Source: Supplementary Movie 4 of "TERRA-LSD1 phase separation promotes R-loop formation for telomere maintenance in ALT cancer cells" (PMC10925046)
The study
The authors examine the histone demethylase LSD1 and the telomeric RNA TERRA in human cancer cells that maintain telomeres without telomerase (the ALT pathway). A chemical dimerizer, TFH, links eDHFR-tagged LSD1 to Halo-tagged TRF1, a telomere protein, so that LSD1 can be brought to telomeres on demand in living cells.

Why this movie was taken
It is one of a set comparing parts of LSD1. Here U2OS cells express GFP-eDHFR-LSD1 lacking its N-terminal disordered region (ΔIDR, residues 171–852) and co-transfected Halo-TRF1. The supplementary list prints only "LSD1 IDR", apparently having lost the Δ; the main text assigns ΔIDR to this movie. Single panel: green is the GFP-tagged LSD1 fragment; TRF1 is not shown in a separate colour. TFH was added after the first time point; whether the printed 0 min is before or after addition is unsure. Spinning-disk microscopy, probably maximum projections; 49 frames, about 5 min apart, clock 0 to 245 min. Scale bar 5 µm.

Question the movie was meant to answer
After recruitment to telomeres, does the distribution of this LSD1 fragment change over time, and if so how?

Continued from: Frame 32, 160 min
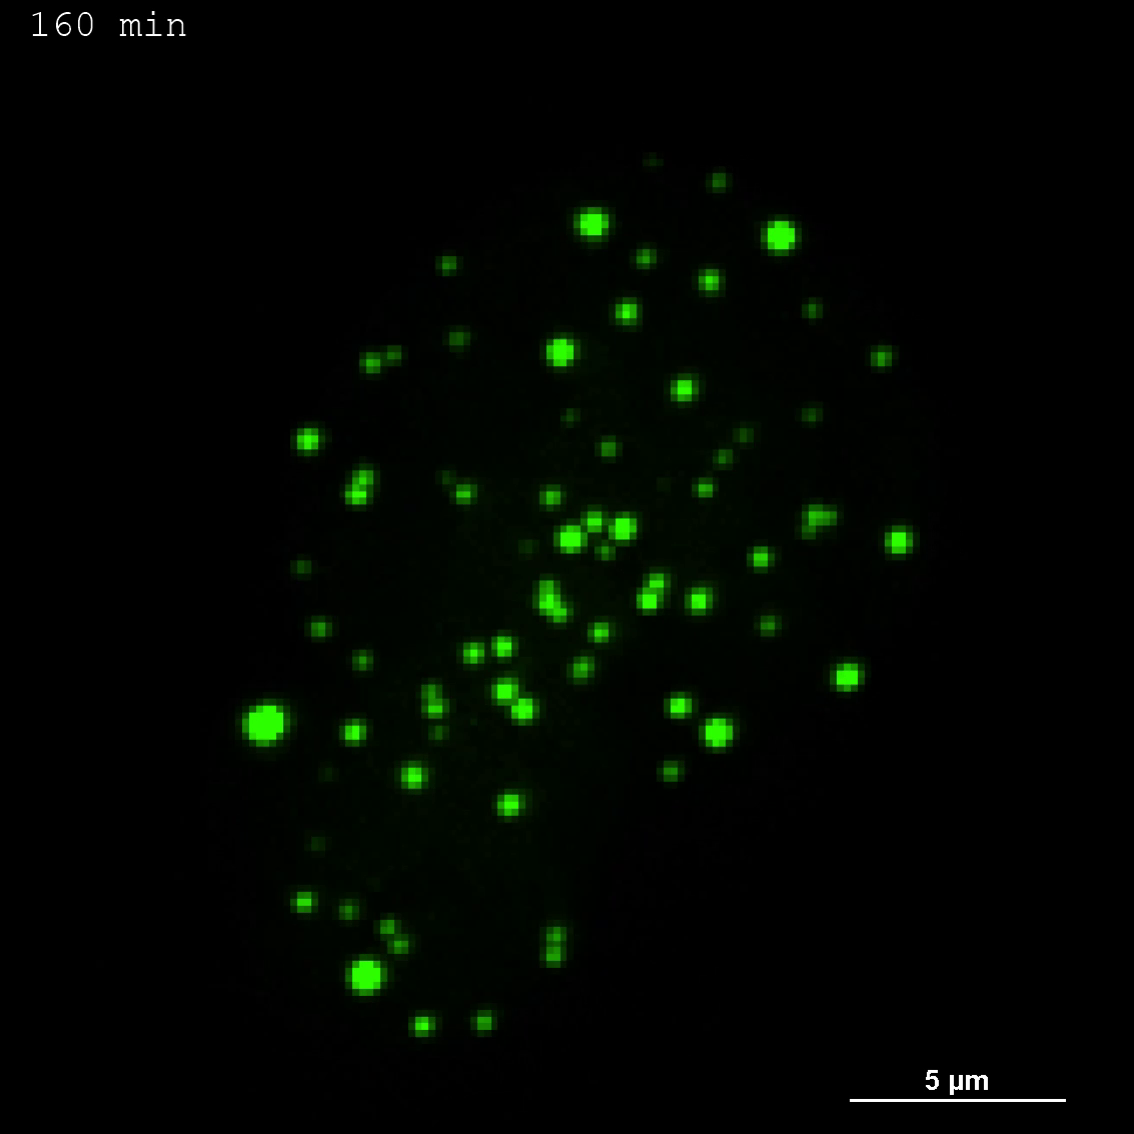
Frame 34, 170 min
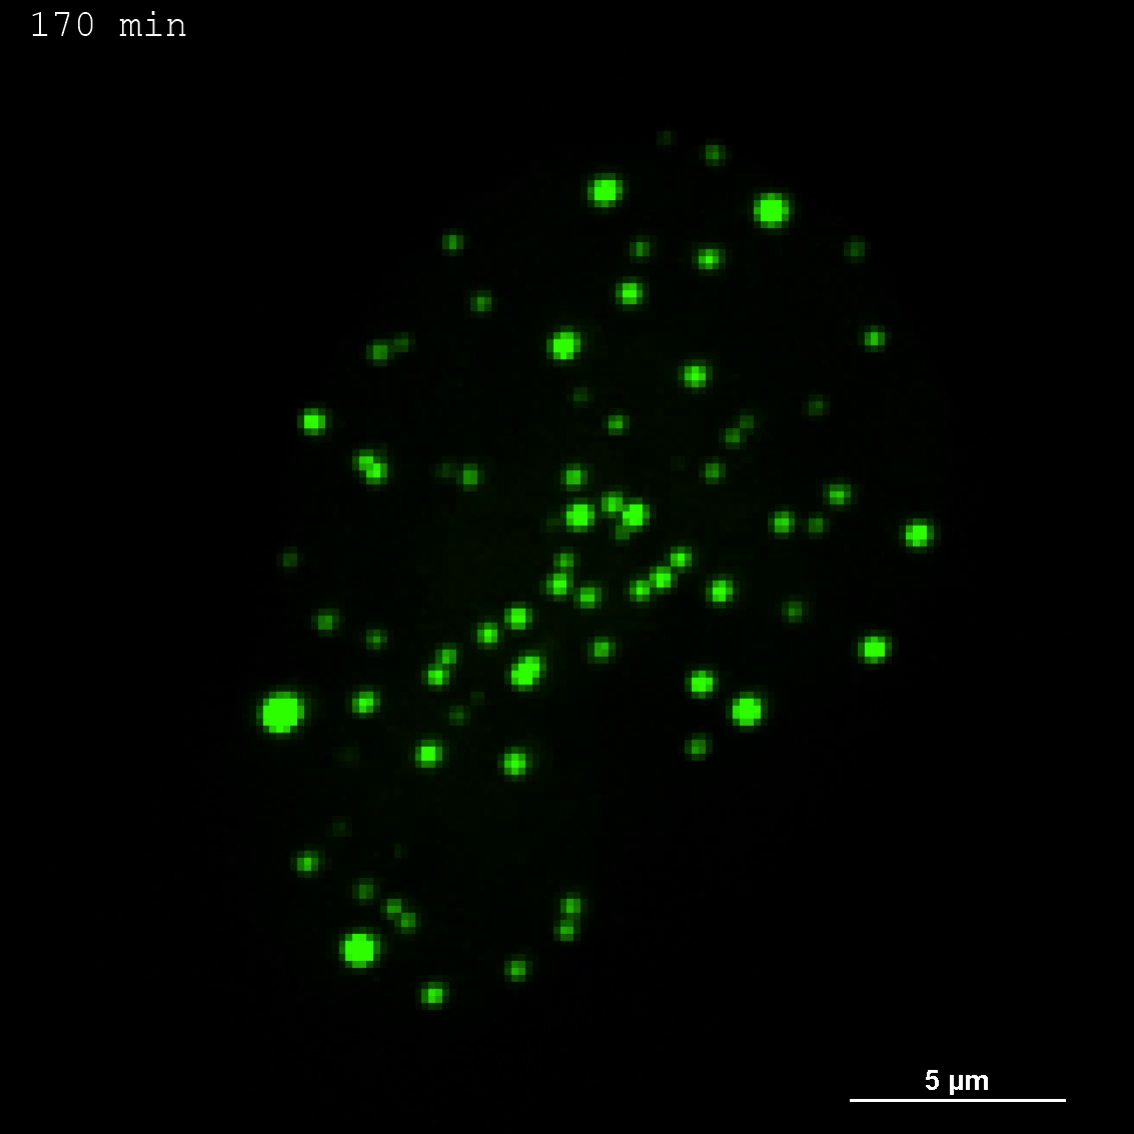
The ΔIDR-coated telomeres keep rearranging within small groups, with no net clustering. The lobed central chain opens: its members are distinct at 165 min, and one stands about 0.7 µm from its nearest partner by 170 min. A nearby lone telomere meanwhile probably crosses to an adjacent doublet, making a row of three distinguishable foci. A dim telomere also leaves a tight group near the nuclear margin, while the two remaining there now look single, an unproven join.

The pair below the crowd that has repeatedly met and parted stays about 0.6 µm apart at 165 min, then closes into one bright, elongated spot. Its history makes another reversible contact as likely as fusion. Inward from the largest focus, an overlapping pair reopens to about 0.5 µm.

The nucleus carries most telomeres in one general direction, unequally, but one at the lower end outruns its neighbour, moving about 1.4 µm. The largest focus persists among about 70, so contact still rarely produces stable coarsening.

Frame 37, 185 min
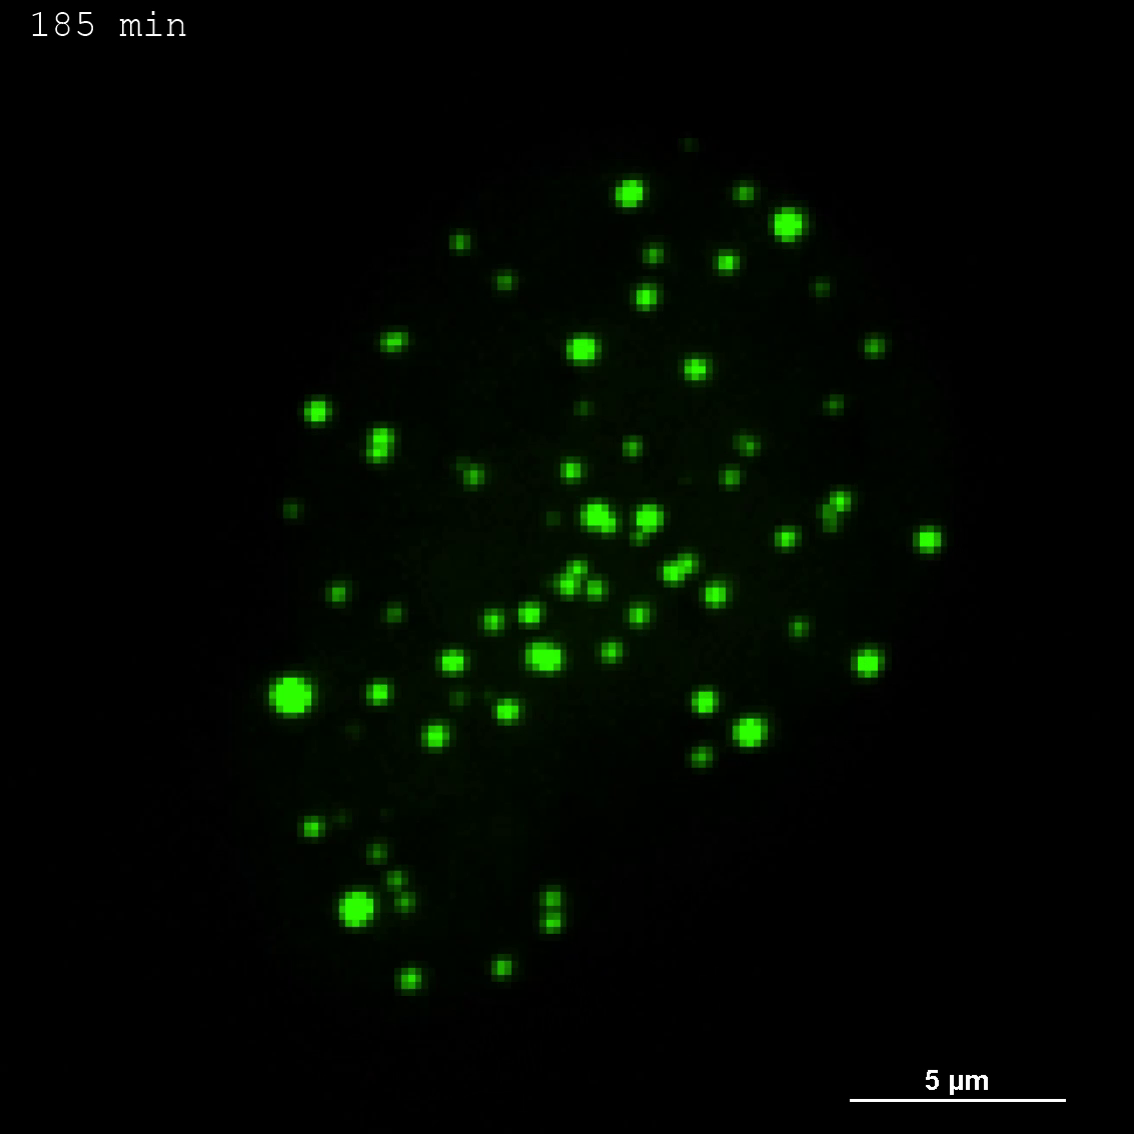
The ΔIDR-coated telomeres continue to make and break contacts, and the bright pair below the crowd shows it again: the elongated spot seen at 170 min resolves into two touching foci at 175 min, then closes into a broad spot by 185 min. Repeated reopening suggests two telomeres held close, perhaps by shared chromatin or recombination contacts, rather than fused.

The row of three beside the crowd also breaks up. Its lower end member leaves by 180 min and ends about 1.2 µm away, while the other two spread and then touch. Better evidence of joining comes from the doublet between the largest focus and the crowd: by 175 min it becomes one focus about as bright as its two members together and stays so, though it has reopened before. By contrast, the bright focus below it, single since 155 min, shows two lobes at 175–180 min before closing again. A dim marginal pair looks single only at 185 min.

The lower end draws about 0.9 µm toward the rest as the nucleus deforms, carrying its telomeres along. The largest focus persists and about 70 foci remain, so coarsening is still minimal.

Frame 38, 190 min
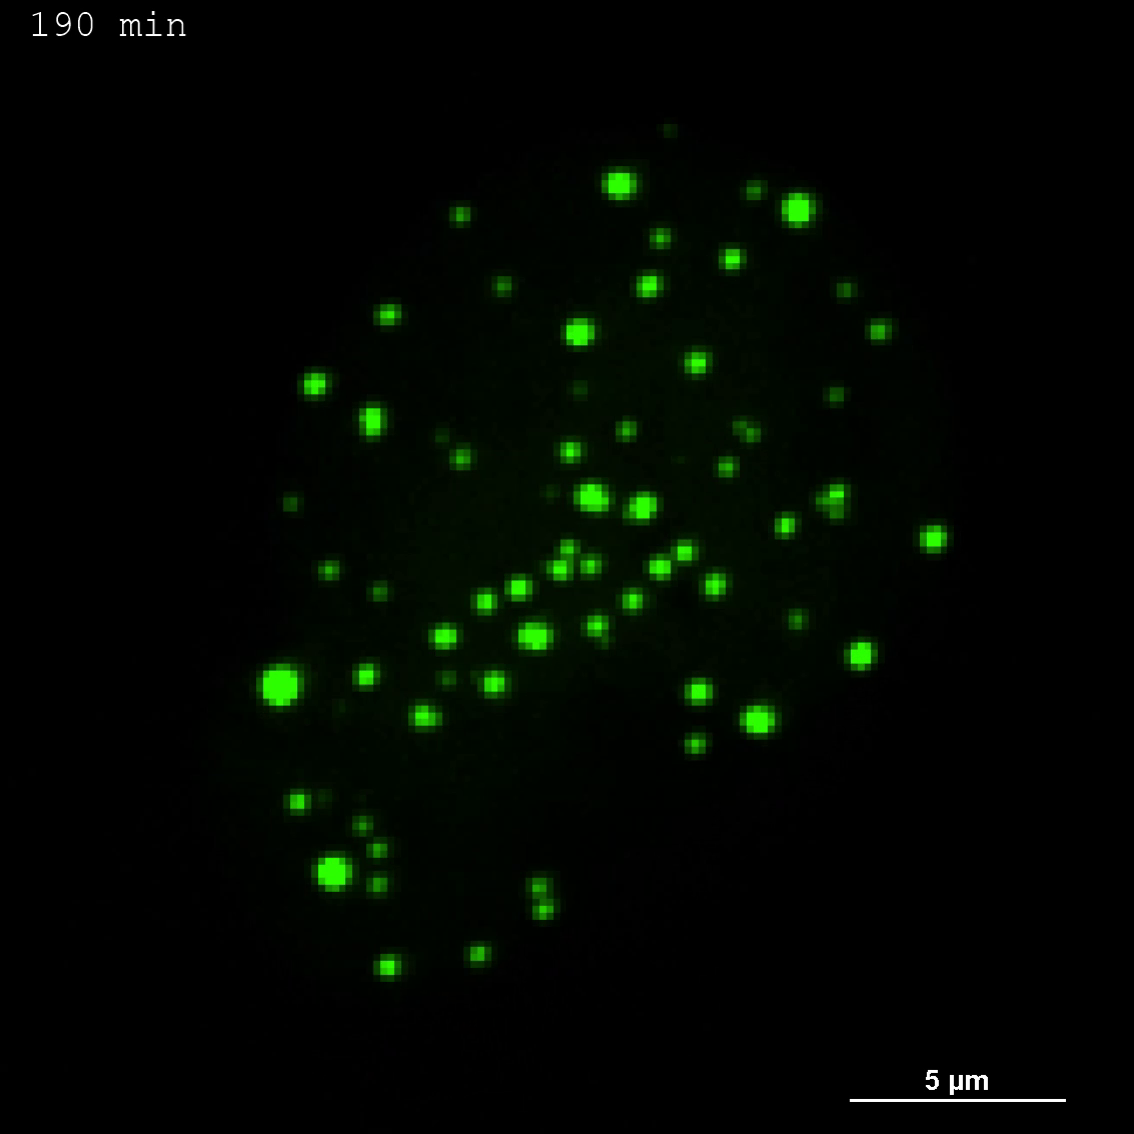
The ΔIDR-coated telomeres again loosen some contacts while tightening others, so the fragment stays bound without locking most of them together. Just below the central crowd's brightest foci, a touching pair separates from about 0.4 to 0.7 µm. At the lower end, the small telomere and its dim neighbour part from about 0.55 to 0.8 µm, although the small one stays about 1.1 µm from the large focus. In the other direction, two bright central telomeres draw in the dim shoulders they carried at 185 min and look more compact, which overlap or a depth shift could explain as well as joining.

The repeatedly reopening pair below the crowd remains one broad spot, still too briefly to count as fused. The nucleus turns and deforms unevenly, shifting the large lower focus by about 1 µm while the opposite side barely moves, which probably contributes to the new spacings. The largest focus persists, and the count is little changed.

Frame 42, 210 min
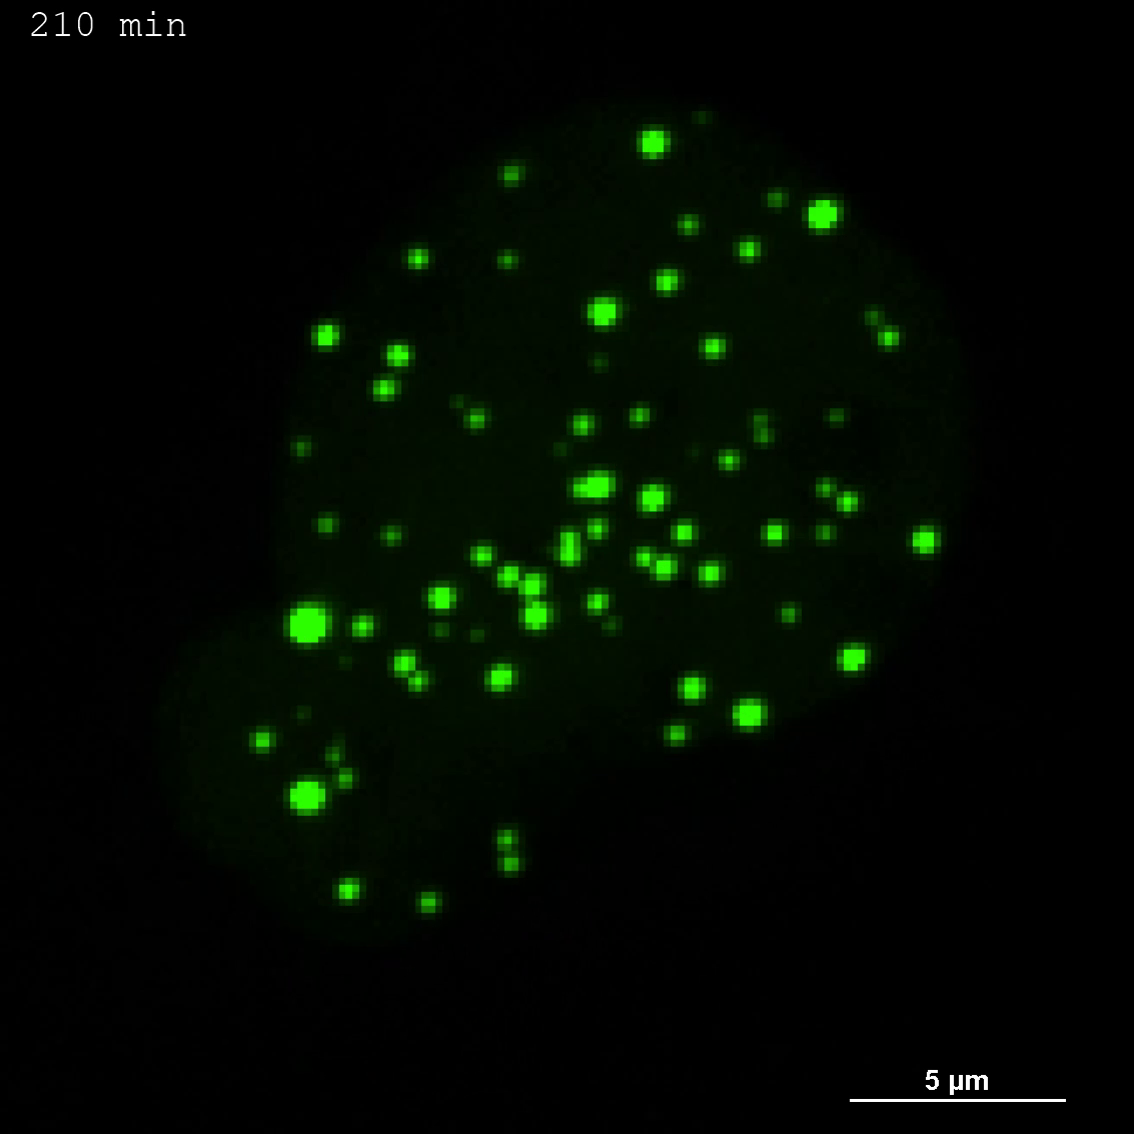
The telomeres mostly loosen their contacts, while one long-contested partnership probably closes. At the lower end, the small telomere moves from about 1.1 µm away to touch the large focus at 195 min, overlaps it at 200 min and is not seen separately at 205 or 210 min. This is a likely capture, though stacking in depth remains possible.

Several apparent joins come undone. The pair below the crowd reopens to about 0.7 µm, an elongated focus near the margin resolves into two about 0.85 µm apart, and the bright focus that showed two lobes at 175–180 min opens again, its members about 0.55 µm apart by 205 min. The doublet that fused next to it by 175 min, however, is still one bright spot. The brightest central focus splits by 200 min, then draws back into a bar.

The nucleus turns, carrying its lower end about 2 µm. The unbound ΔIDR pool in the nucleoplasm brightens about 1.5-fold and now plainly outlines a main body and a lower lobe. Telomeric foci do not dim in step, so continued expression or a focus change explains the rise better than release from telomeres. There is little net coarsening.

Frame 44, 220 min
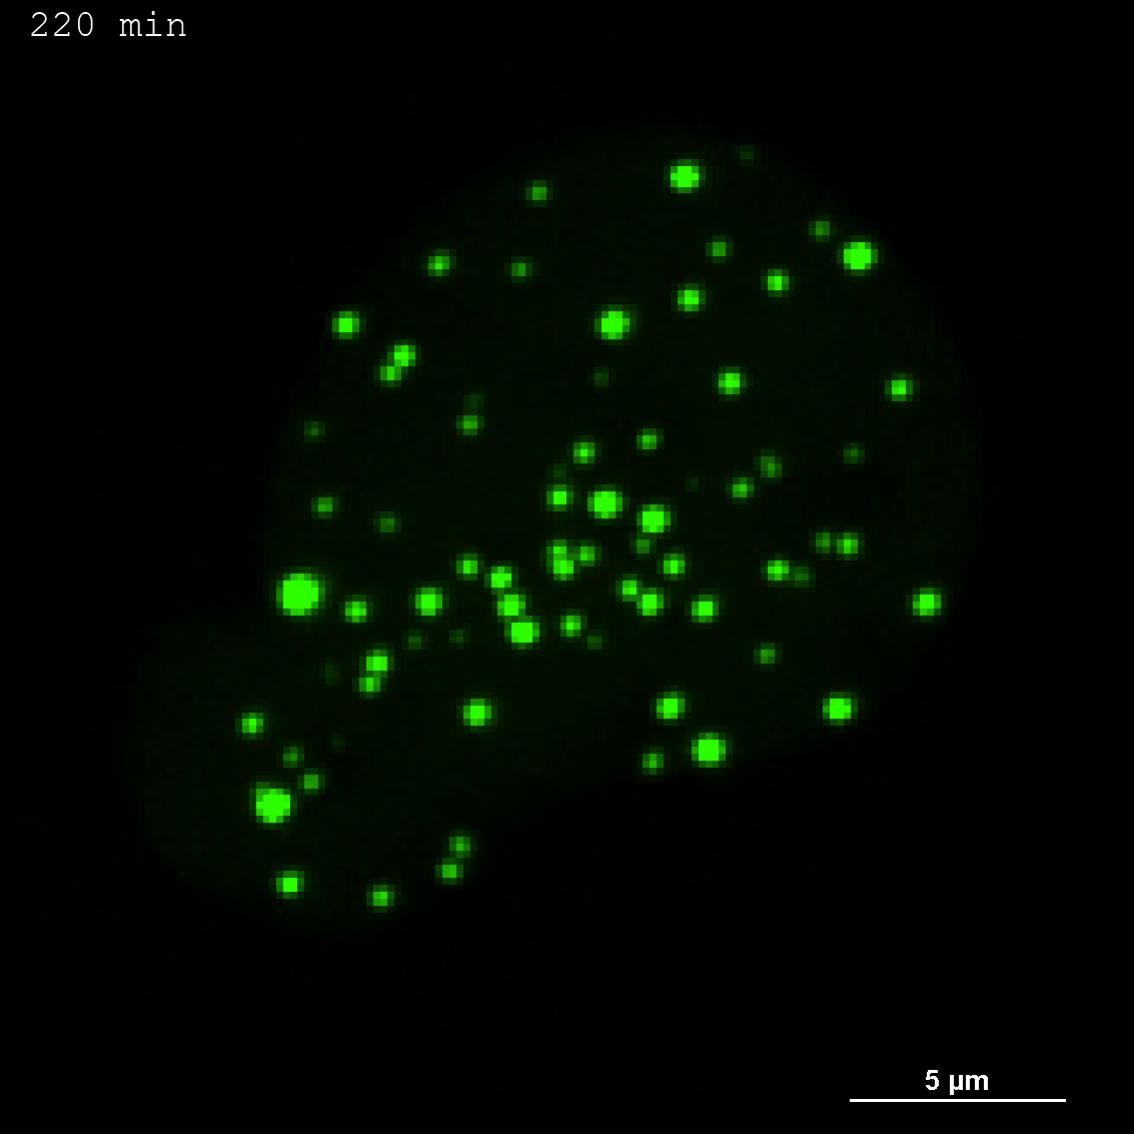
The telomeres again exchange contacts, and the nearest thing to a central cluster comes apart: the bar that had drawn together by 210 min resolves into two foci about 0.75 µm apart at 215 min and just over 1 µm at 220 min. A dim telomere also emerges beside the bright focus next to it, through an elongated shape at 215 min, although it could have shifted in depth.

Opposite changes occur elsewhere. A touching pair at the nuclear margin becomes one focus by 215 min and stays single, a possible join. A dim telomere leaves its group and steadily halves its distance to another, from about 1.2 to 0.6 µm. Two small doublets swing round more than the nucleus turns yet remain resolved, suggesting close tethering without fusion.

The lower focus keeps its captured telomere and the largest persists. The unbound haze and lobed nuclear outline also remain, so they are not a one-frame fluctuation. With nearly 70 foci, the ΔIDR fragment still supports little lasting coarsening.

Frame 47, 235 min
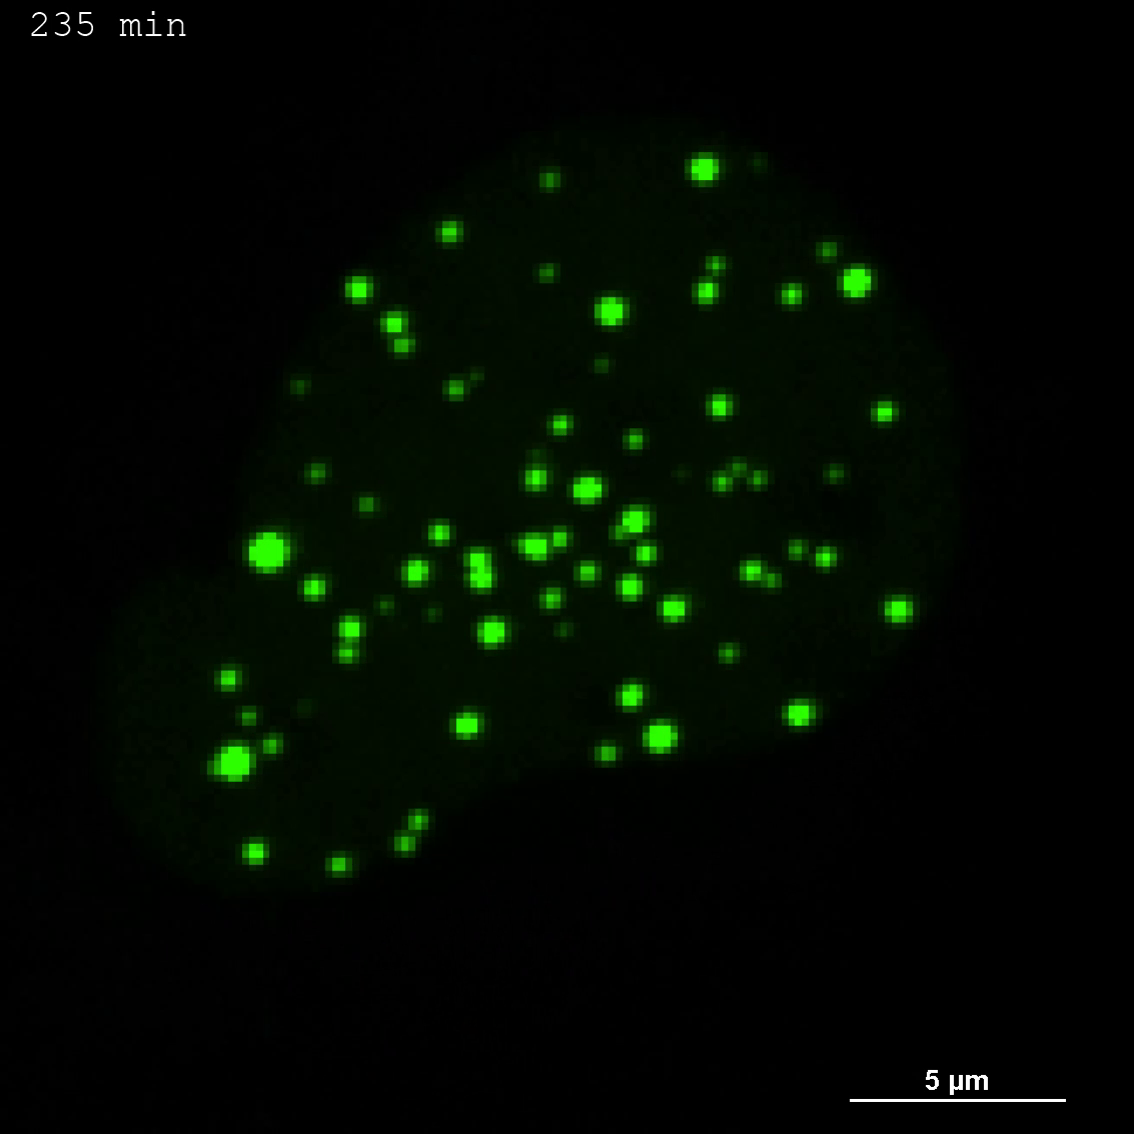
The telomeres again swap contacts without net clustering, and one capture I called likely now looks insecure. The large lower focus, single since 205 min, carries a small shoulder at its outer side at 230 and 235 min, so the telomere it took in is probably re-emerging, unless another has come up from a different depth.

In the central crowd, a chain of three loses its lower member, which leaves by 225 min and ends about 1.3 µm away while the other two tighten. A nearby pair opens from about 0.6 to 1.0 µm. Conversely, two members of a tight trio become one elongated focus by 225 min, an unproven join, and two upper telomeres halve their gap to about 0.7 µm.

The nucleus rotates and drifts, but one doublet swings much further without separating, again suggesting tethering. The largest focus and unbound haze persist, with nearly 70 foci. Stable loading of the ΔIDR fragment still produces mostly reversible associations, as ordinary ALT encounters could.

